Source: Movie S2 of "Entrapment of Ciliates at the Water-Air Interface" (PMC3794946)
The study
The authors film swimming microorganisms where water meets air and ask how they behave there, compared with inside the liquid and near a solid wall. Most of the work is on the ciliate Tetrahymena thermophila, testing biological responses and physical properties of the surface.

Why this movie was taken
It shows a second organism, Volvox carteri, at the water-air interface, beside the main Tetrahymena movies. The paper describes placing a droplet containing the organisms on a glass slide. No strain, mutation or added treatment is given for this movie. It is a single bright-field view through an upright microscope, in grey levels, with no fluorescent marker. It was recorded and is displayed at 30 frames per second, so 100 frames would cover about 3.3 s. There is no printed clock or scale bar, and the objective magnification is missing from the text available. The paper does not name the structures visible inside the Volvox.

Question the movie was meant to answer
How do Volvox at the water-air interface move, and does their position change over time?

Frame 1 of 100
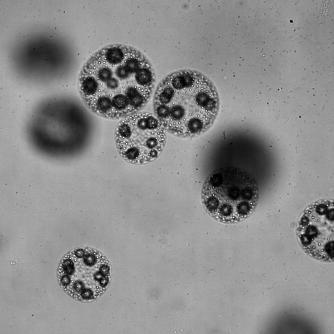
Each Volvox is a multicellular green alga: a hollow-looking sphere of transparent extracellular matrix with many small somatic cells embedded at its surface. In V. carteri each somatic cell carries two flagella, and their coordinated beating, directed mostly toward the posterior, drives the spheroid forward while spinning it about its anterior-posterior axis. The fine granular dots across each sphere fit these somatic cells. The larger dark bodies, roughly six to a dozen per spheroid, are probably gonidia (the reproductive cells) or embryos developing from them, dark because they are dense and rich in chlorophyll. The flagella are not resolved.

The movie asks whether this propulsion carries spheroids along the water-air interface or leaves them in place. Six spheroids share the focal plane, presumably at or near the surface, while several blurred ones lie at other depths, one of them overlapping a sharp spheroid. Three sharp spheroids lie in close contact; elsewhere, Volvox near a surface draw each other together through the flows they generate, but chance or capillary attraction could also group them. The spheroids differ in size, probably reflecting age. In several, the dark bodies ring a clearer centre, as expected if the posterior reproductive cells are seen along the swimming axis. One frame cannot show spin or travel, but these bodies will serve as natural markers for both.

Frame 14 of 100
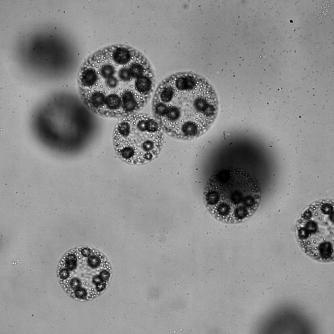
The flagella are spinning the spheroids nearly in place rather than driving them across the surface. In about 0.4 s, the reproductive bodies in all six sharp spheroids turn clockwise as displayed, by roughly 10-19°, or one turn every 8-16 s. Because these bodies circle a nearly fixed centre while staying in focus, the spin axis must lie close to the line of sight, roughly perpendicular to the interface. The shared direction fits spheroids facing the same way, with the same oblique flagellar beat. In a relative, V. rousseletii, spheroids spin counterclockwise seen from behind [PMC2920248]; if V. carteri matches and the image is not mirrored, these face the viewer, so forward thrust is probably held back by the surface.

Within the touching trio, the largest spheroid turns about as fast as the separate ones, while its two neighbours turn only about 10°. Same-direction rotors shear against each other where they meet, which could slow them. The neighbours also shift slightly clockwise around the largest. Two blurred spheroids beside the trio move a short way toward it while their shading also turns clockwise by about 20°, so spin is not confined to the focal plane.

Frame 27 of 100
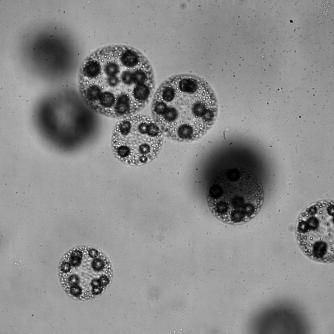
The flagella keep up a steady spin with little travel: in the next 0.4 s the largest spheroid and the isolated one turn a further 17-18° clockwise, about one turn every 9 s, while their centres barely move. The largest spheroid's two neighbours again lag, the right-hand one at about 8° and the smaller at about 12°. Size alone does not explain this, since the small isolated spheroid spins fast, so shear at the contacts remains a plausible brake. The right-hand neighbour also edges further clockwise around the largest, as mutual drag would produce.

The spheroid overlapped by the blurred one shifts slightly sideways, and its reproductive bodies change spacing, several crowding together on one side. Its axis is therefore probably tilted or wobbling rather than exactly perpendicular to the surface.

The blurred spheroids move in different directions: upper left rightward, lower right up and left, and the one over the tilted spheroid down and left. That argues against uniform drift and favours their own swimming or a swirl, possibly driven by the spinning spheroids.

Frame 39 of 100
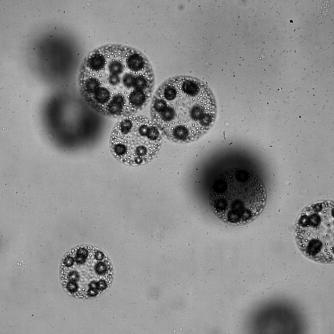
The flagella keep the spheroids spinning at nearly constant rates. The largest turns another 15° or so clockwise, and the isolated and overlapped ones roughly 15-20°, while the largest's two neighbours again manage only about 10°. Three intervals of the same ranking make a lasting brake within the trio more likely than a momentary lapse in beating.

Both neighbours also edge a little further clockwise around the largest, staying in contact. Sharing drag, they are beginning to turn as a group, though very slowly. Paired Volvox near a surface are known to orbit each other in this way, slowing their spin as they do, through lubrication forces in the narrow gap.

The blurred spheroids travel farther: the two left of the trio shift rightward toward it, the lower right one goes up and left, and the one overlapping a sharp spheroid slides farther over it. This could be clockwise swirl with inflow, but independent swimming remains equally possible. At the focal plane, spheroids mostly spin; away from it, they travel more.

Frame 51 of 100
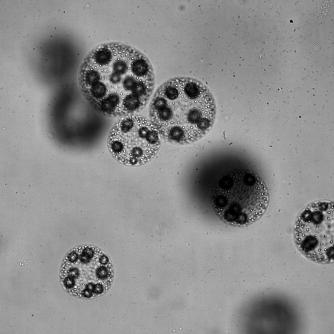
The flagella are now turning the trio both as individuals and, much more slowly, as a group. Both neighbours move about 2° clockwise around the largest spheroid in 0.4 s, with their mutual spacing unchanged. That matched shift fits bodies coupled by fluid drag in their narrow gaps better than two independent swimmers. At this rate an orbit would take a little over a minute, against a spin of about 9 s for the largest. The brake persists: it turns about 16°, the smaller neighbour 10-11° and the right-hand one only about 8°, while the separate spheroids turn about 16°.

The overlapped spheroid moves slightly down and right as the blurred one slides left, uncovering more of it. They could be pushing each other through flow, or one may simply be swimming past at another depth. The upper-left blurred spheroid now moves down as much as rightward, against the clockwise swirl suggested earlier. Its heading has swung steadily clockwise since the start, as expected of a tilted, spinning swimmer on a helical path, so its own swimming fits better than flow. The isolated spheroid still spins essentially in place.

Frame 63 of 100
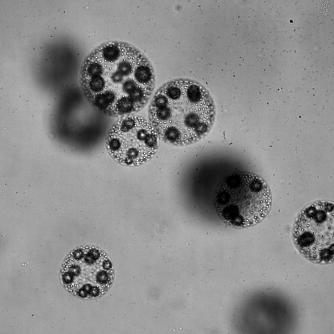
The trio is turning as a linked unit while each spheroid's flagella keep spinning it. The right-hand neighbour edges down, the smaller one left and the largest slightly right and up, all clockwise around a shared centre, with contacts and spacing kept. That refines the earlier picture of two neighbours circling a fixed hub. The shift is again only about 2°, which fits three same-direction spinners dragging one another round through the thin fluid between them.

Spin rates hold: the largest, isolated and overlapped spheroids turn about 15-17°, the two neighbours about 9°. Such steadiness suggests uninterrupted beating, with the neighbours slowed by drag.

Of the blurred spheroids left of the trio, the upper now moves mainly down and the lower right and down, opposite to the clockwise flow the trio should generate, so passive swirl explains them poorly. Both first headed up and right, and their headings have swung clockwise while their shading kept turning the same way; helical swimming by tilted spheroids is likelier. The overlapped spheroid again shifts down and right while the blurred one above or below slides left, so spheroids at the focal plane are not all fixed in place.

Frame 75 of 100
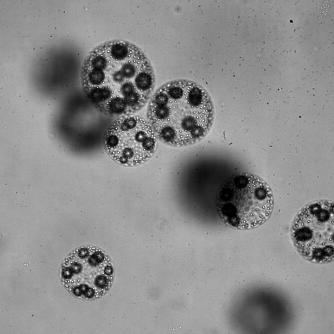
The trio keeps spinning as three separate, flagella-driven bodies that slip past one another, which argues against their matrices being stuck together. Across the gap, reproductive bodies near the edge of the largest spheroid sweep down and left while those in its right-hand neighbour creep upward. Opposite motions like these shear the thin fluid layer, supporting the brake proposed earlier: the largest turns about 17°, its neighbours only 9-11°. The trio again rotates clockwise as a group by about 2°, its spacing kept.

The isolated spheroid turns about 15° in place. The overlapped one turns too, but its bodies sweep unequal angles (about 12-22°), as a tilted or wobbling axis would produce, and it shifts further down and right as the blurred one moves left. The partly visible spheroid at the edge also drifts slightly left.

Of the blurred spheroids beside the trio, the lower moves mainly right, the upper mainly down. These differing paths still favour swimming or local inflow over one shared current.

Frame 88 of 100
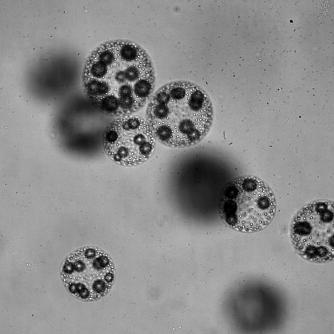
The flagella keep every sharp spheroid spinning clockwise. The largest, isolated and edge spheroids turn about 17-18° in 0.43 s, so one turn still takes about 9 s.

The trio's drag is less uniform than before: the right-hand neighbour still turns only about 8°, but the smallest now turns about 15°, up from 9-12°. Its contact gaps may have widened slightly below what the image resolves, its flagella may be driving it harder, or the spinning blurred spheroid that now overlaps its outer edge may be stirring the fluid around it. The trio still rotates about 2° as a group, so fluid coupling persists.

The overlapped spheroid keeps moving down and right while its blurred partner slides left. The two drew together over the first second or so and have parted since, as two swimmers crossing at different depths would, so they show no lasting capture.

The upper blurred spheroid beside the trio now heads left and down, away from the largest, while the lower one hardly moves. Steady inflow toward the trio therefore looks doubtful. The upper one's heading has now swung through more than a third of a turn at a pace similar to the spins, which favours helical swimming around a tilted axis.

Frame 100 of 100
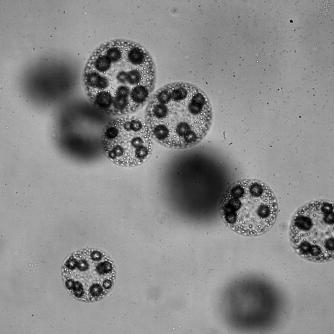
The flagella keep the spheroids spinning near the surface while producing little travel. The largest, isolated and edge spheroids turn another 16-17° clockwise in 0.4 s. The smallest member of the trio again turns about 14°, so its speed-up has lasted two intervals, while its right-hand neighbour turns only 6-7°. This corrects the earlier idea of a lasting brake on both neighbours: contact shear alone does not set the rate, and gap width or differences in flagellar drive probably matter too.

The trio again rotates clockwise by 2-3° as a group, keeping close company, as fluid-coupled spinners would. The overlapped spheroid turns about 16° and moves down and right as its blurred partner slides left. Even so, it covers only about a sixteenth of its diameter.

The two blurred spheroids left of the trio, which began by heading up and right, now head down or down and left, completing clockwise arcs, while the lower right one still travels almost straight. Most near-surface spheroids, by contrast, hold position while rotating. Their thrust is probably directed against the interface, but this movie alone cannot show what holds them there.

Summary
Each Volvox is a sphere of transparent matrix whose surface somatic cells beat flagella that, from other work, produce both thrust and spin. Probable gonidia or young embryos inside serve as rotation markers. Throughout the 3.3 s, all six sharp spheroids spin clockwise with little travel, their axes near the line of sight. The largest and the isolated one turn 130-135°, or once every 9 s, at steady rates.

In the touching trio, the right-hand neighbour turns only about 70°. The smallest turns about 90°, and speeds up after about 2.5 s (frames 75-100). The trio also rotates clockwise as a group by about 15-17°, a rate of one orbit in 70-80 s, with spacing nearly unchanged. Fluid drag between same-direction spinners probably links them.

The overlapped spheroid is the exception: small shifts accumulate to nearly 0.4 of its diameter as its blurred partner, after first drawing closer, crosses the other way. The blurred spheroids at other depths travel farther on differing paths, so one shared current is unlikely. Those whose shading can be followed also spin clockwise. Three of the four curve clockwise, two of them swinging their heading by about 150-170°, at a pace similar to the spins; this fits helical swimming around tilted axes.

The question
The movie answers this partly. Volvox in the focal plane mainly rotate, and most change position little. Between frames 1 and 100, the isolated and largest spheroids shift by about a tenth of a diameter or less while turning more than a third of a revolution. The edge spheroid drifts about a tenth. The trio's neighbours move about a quarter, mostly through group rotation, and the overlapped one moves most. Blurred spheroids at other depths cover roughly half a diameter or more along their paths.

Frames 1, 27, 51, 75 and 100 show this. The movie does not show that the focal plane is the interface, has no solid-wall comparison for Volvox, and cannot tell what holds the spheroids. Nor can 3.3 s show how long they stay.

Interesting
1. Contact may slow trio members unequally: the largest spins like the isolated spheroid, but the right-hand one at half that rate. Unequal gaps or flagellar drive could explain this. I am confident of the rates, not the cause. Measure spin before and after separating spheroids with a micropipette, and map flow in the gaps with tracer beads.

2. The overlapped spheroid drifts while its reproductive bodies sweep unequal angles. A tilted axis might turn some thrust sideways, though its blurred partner's flow could push it instead. The curved paths of the blurred spheroids suggest that tilted, spinning swimmers do travel sideways. Confidence is low to moderate. Side-view imaging, with and without a nearby partner, would separate these.

3. All sharp spheroids spin in one direction, suggesting that they point the same way. If V. carteri shares the handedness of V. rousseletii, counterclockwise seen from behind [PMC2920248], and the image is not mirrored, their anterior poles face the viewer. Blurred spheroids at other depths share the spin direction, so contact with the surface is probably not needed for the alignment; posterior-heaviness, known to point Volvox upward [PMC5070036], or light could do it. I am fairly confident of shared orientation, but not of its cause. Film hanging and upright droplets, vary light direction, and match medium density to the spheroids.

